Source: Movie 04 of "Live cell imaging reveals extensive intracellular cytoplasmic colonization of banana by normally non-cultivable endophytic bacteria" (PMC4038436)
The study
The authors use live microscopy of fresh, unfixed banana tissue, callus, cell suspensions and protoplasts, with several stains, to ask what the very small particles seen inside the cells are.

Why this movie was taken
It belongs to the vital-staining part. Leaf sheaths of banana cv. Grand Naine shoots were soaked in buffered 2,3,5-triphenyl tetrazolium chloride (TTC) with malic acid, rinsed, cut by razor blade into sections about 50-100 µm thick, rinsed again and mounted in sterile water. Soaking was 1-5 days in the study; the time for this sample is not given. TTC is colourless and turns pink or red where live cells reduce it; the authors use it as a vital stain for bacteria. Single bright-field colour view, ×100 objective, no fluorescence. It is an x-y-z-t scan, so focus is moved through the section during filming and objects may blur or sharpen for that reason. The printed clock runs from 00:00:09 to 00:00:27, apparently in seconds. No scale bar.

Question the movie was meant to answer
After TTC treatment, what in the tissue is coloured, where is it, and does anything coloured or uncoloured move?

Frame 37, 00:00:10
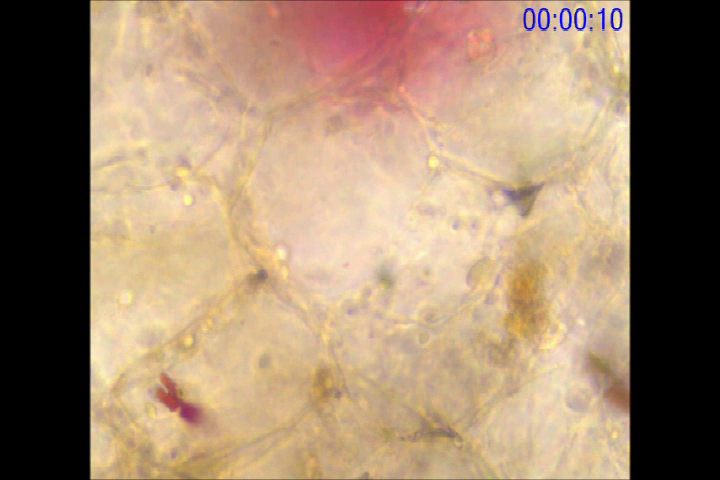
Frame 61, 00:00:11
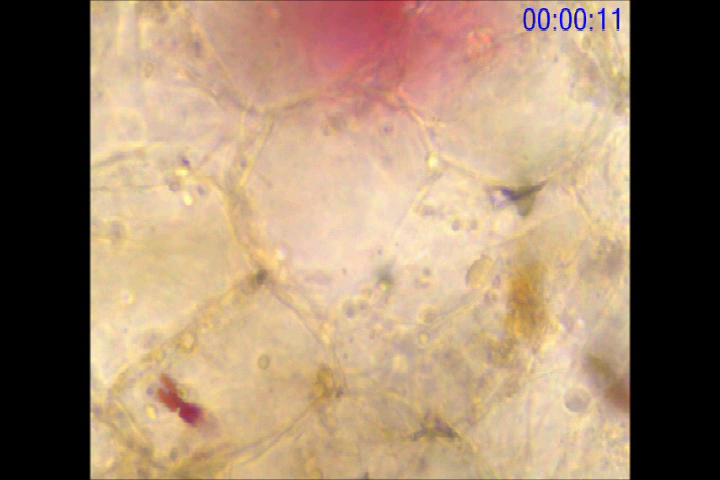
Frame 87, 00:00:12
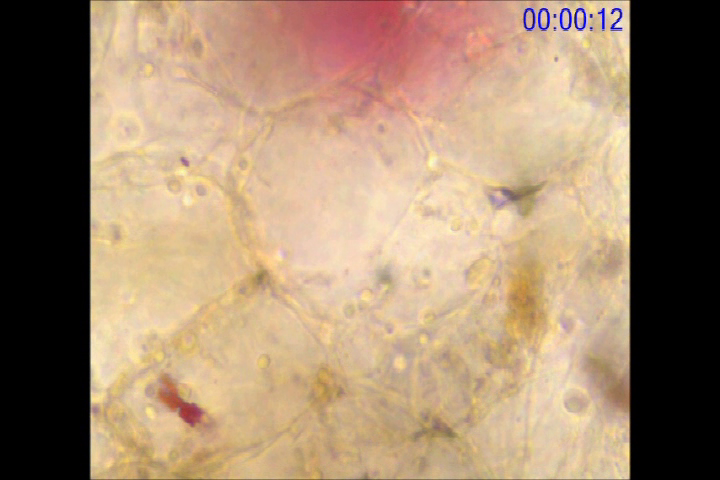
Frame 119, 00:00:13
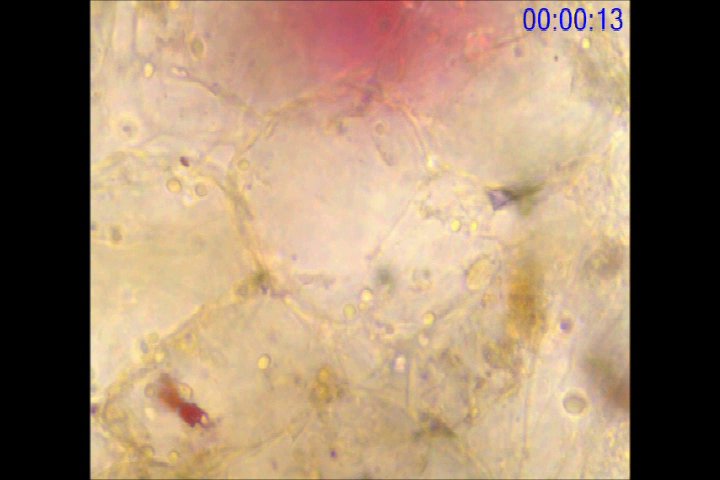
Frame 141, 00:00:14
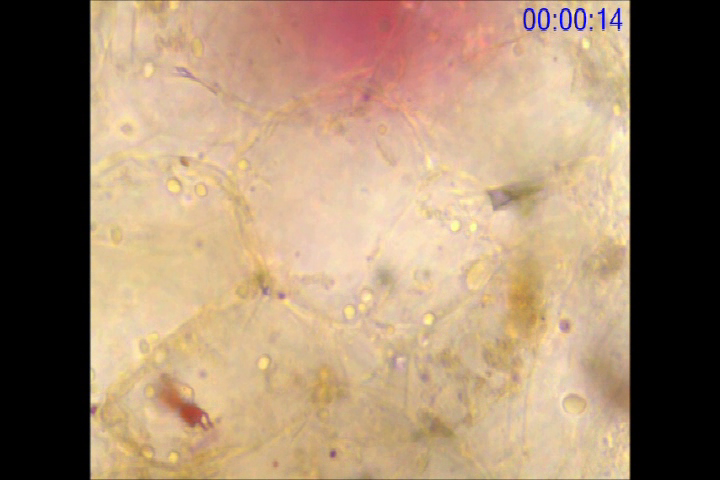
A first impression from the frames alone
Several round bodies share one colour sequence through focus, which weakens colour as evidence of formazan. Seen: the paired bodies are dark violet near frame 37 and bright yellow by about frame 108. Granules low in the same cell are violet near frames 123-154, then brownish, then yellow-orange by about frame 200. The rounded body beside the brownish aggregate goes violet, reddish, then orange with a pale part at similarly late levels, and reverses on the return. Inference: these may be similar refractile bodies at different depths, each passing through the same dark-to-bright chromatic sequence. The notes took the rounded body as probable pigment; a delayed refractile sequence is a serious alternative. The larger aggregate and the needle are less affected because they stay strongly coloured.

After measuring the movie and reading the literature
Lens colour error mimics dye change in granules
In one film of tetrazolium-treated banana tissue, granules turn violet and then yellow or orange because blue light focuses at a different depth from red and green, but at least one suspect body also absorbs more green than red, as a pigmented body would.

Two limits come first. There is no matching section without TTC, so the decisive control cannot be run, and the pigment's identity is untested. Everything below concerns one field in one movie.

The authors read pink bodies as stained bacteria. The first reader noticed that several granules change from violet to yellow or orange as focus moves, and suggested that all could be colourless refractile bodies at different depths.

The sequences are real, and they have a shared optical cause. In 135 of 138 spots, blue contrast trails green by a median of 66 frames, while red hardly trails. When focus returns, blue leads: the patch median goes from +64 to -50 with red at zero, and blue leads in 5 of 5 bodies that could be followed both ways. A codec delay or a chemical change would not reverse. A dark body therefore looks violet at one depth and yellow or orange at another, whatever it is made of. A smaller blue offset appears in 3 of 3 other movies measured.

The bodies nevertheless do not all behave alike. Five of five chosen refractile bodies go from dark to bright with nearly equal red and green. The rounded body beside the brown aggregate absorbs 0.14 more in green than in red, and granule A 0.12, overlapping four small dark bodies (0.14-0.23). Granule B, at 0.04 and later bright, resembles the refractile bodies. So the low granules are mixed.

Green excess is the better discriminator: a red-to-green ratio below 0.7 occurs in 11 of 584 spots in untreated tissue and 307 of 316 in safranin-stained tissue. Camera colour differs between movies, which weakens the comparison.

Several results count against a clean division. A large colourless ball loses contrast as slowly as the rounded body and turns bright only 104 frames after its peak, about as long as the rounded body can be followed. In the blind count, 3 of 36 bright-turning spots also had low red-to-green ratios, and 16 of 28 never-bright spots had no green excess. Many safranin spots also look bright at some moment. Lack of a bright phase alone is therefore not proof of pigment.

Nor does green absorption mean formazan. The brown aggregate has the same red-to-green ratio as the rounded body, which lies between brown and red material in blue.

The paper's text, Fig. 1 and Fig. 3E,F report stained and unstained particles but no focus-colour test. The optical principle is known. What remains is a caution: hue in a single frame of this movie is not evidence of dye, while red and green contrast compared at their own focus is partial evidence.

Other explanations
1. All are colourless refractile bodies at different depths (first reader). For: same blue lag in the rounded body (58 frames) as paired L (58) and y349 (62); the ball's slow curve resembles the rounded body's. Against: R/G 0.62 and G-R 0.14, beyond paired bodies (0.01-0.03). About 20% for the rounded body, 70% for granule B.
2. Brown native pigment, not formazan. For: brown aggregate R/G 0.64, like the rounded body. Against: B/G at own focus 1.8-2.2 in brown aggregates, 0.67-0.84 in red zone and red cluster, 0.85 in granule A, 1.06 in the rounded body, which lies between. About 30% for the rounded body, 15% for granule A.
3. Light from the neighbouring brown aggregate or red material biasing the ring. Not fully excluded; G-R stays 0.08-0.18 over 54 apertures. About 10%.
4. Chemical change during filming: reverses with focus; under 2%.
5. Codec or frame delay: blue lag flips sign, red stays 0; under 3%.
6. Lateral drift: 2.2 px at most, 0 in x; under 3%.

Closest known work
Nearest opened: PMC12298500 (passages): colour channels focusing at different depths carry phase information on transparent samples. Same principle; there deliberate and calibrated, without pigment or plant tissue. Left as new here: only its application to this movie.
PMC3366950 (passages): TTC formazan granules in E. coli, black in bright field and bright in dark field; no colour-through-focus test.
PMC7912260 (passages; the TTC and chromatic terms returned nothing relevant): intracellular bacteria in plant cell cultures.
Not opened, abstracts only: PMC11543855 (chromatic aberration for phase imaging); PMC8967353 (Cytobacts).

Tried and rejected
Template fit with free offsets misclassified dark body (186,161), refractile 0.90 against pigment 0.88. Refit without offsets, green peak locked, refractile/pigment R2: rounded 0.78/0.91, granule A 0.80/0.92, granule B 0.84/0.78, paired L 0.90/0.61; but cellBL 0.82/0.80 and (202,375) 0.92/0.94 are undecided and windows differ, so this is supporting only.
Fixed G-R cutoff of 0.06 across movies: passed by 3/180 and 22/348 untreated spots; replaced by R/G.
Integrated light deficit: rounded +13.4, granule A +6.0, but the colourless ball +19.7 and granule B +2.5; unreliable on uneven background.
'Never turns bright' as the sole test: failed on the ball and on Movie 5.
Asymmetry over all spots is a continuum, not two clusters.
One untreated body had R/G 0.72 (1 of 8 hand-picked).
Lag in the near-static end (frames 440-538) is meaningless.
Six literature searches showed no paper on colour-through-focus error in TTC plant sections.

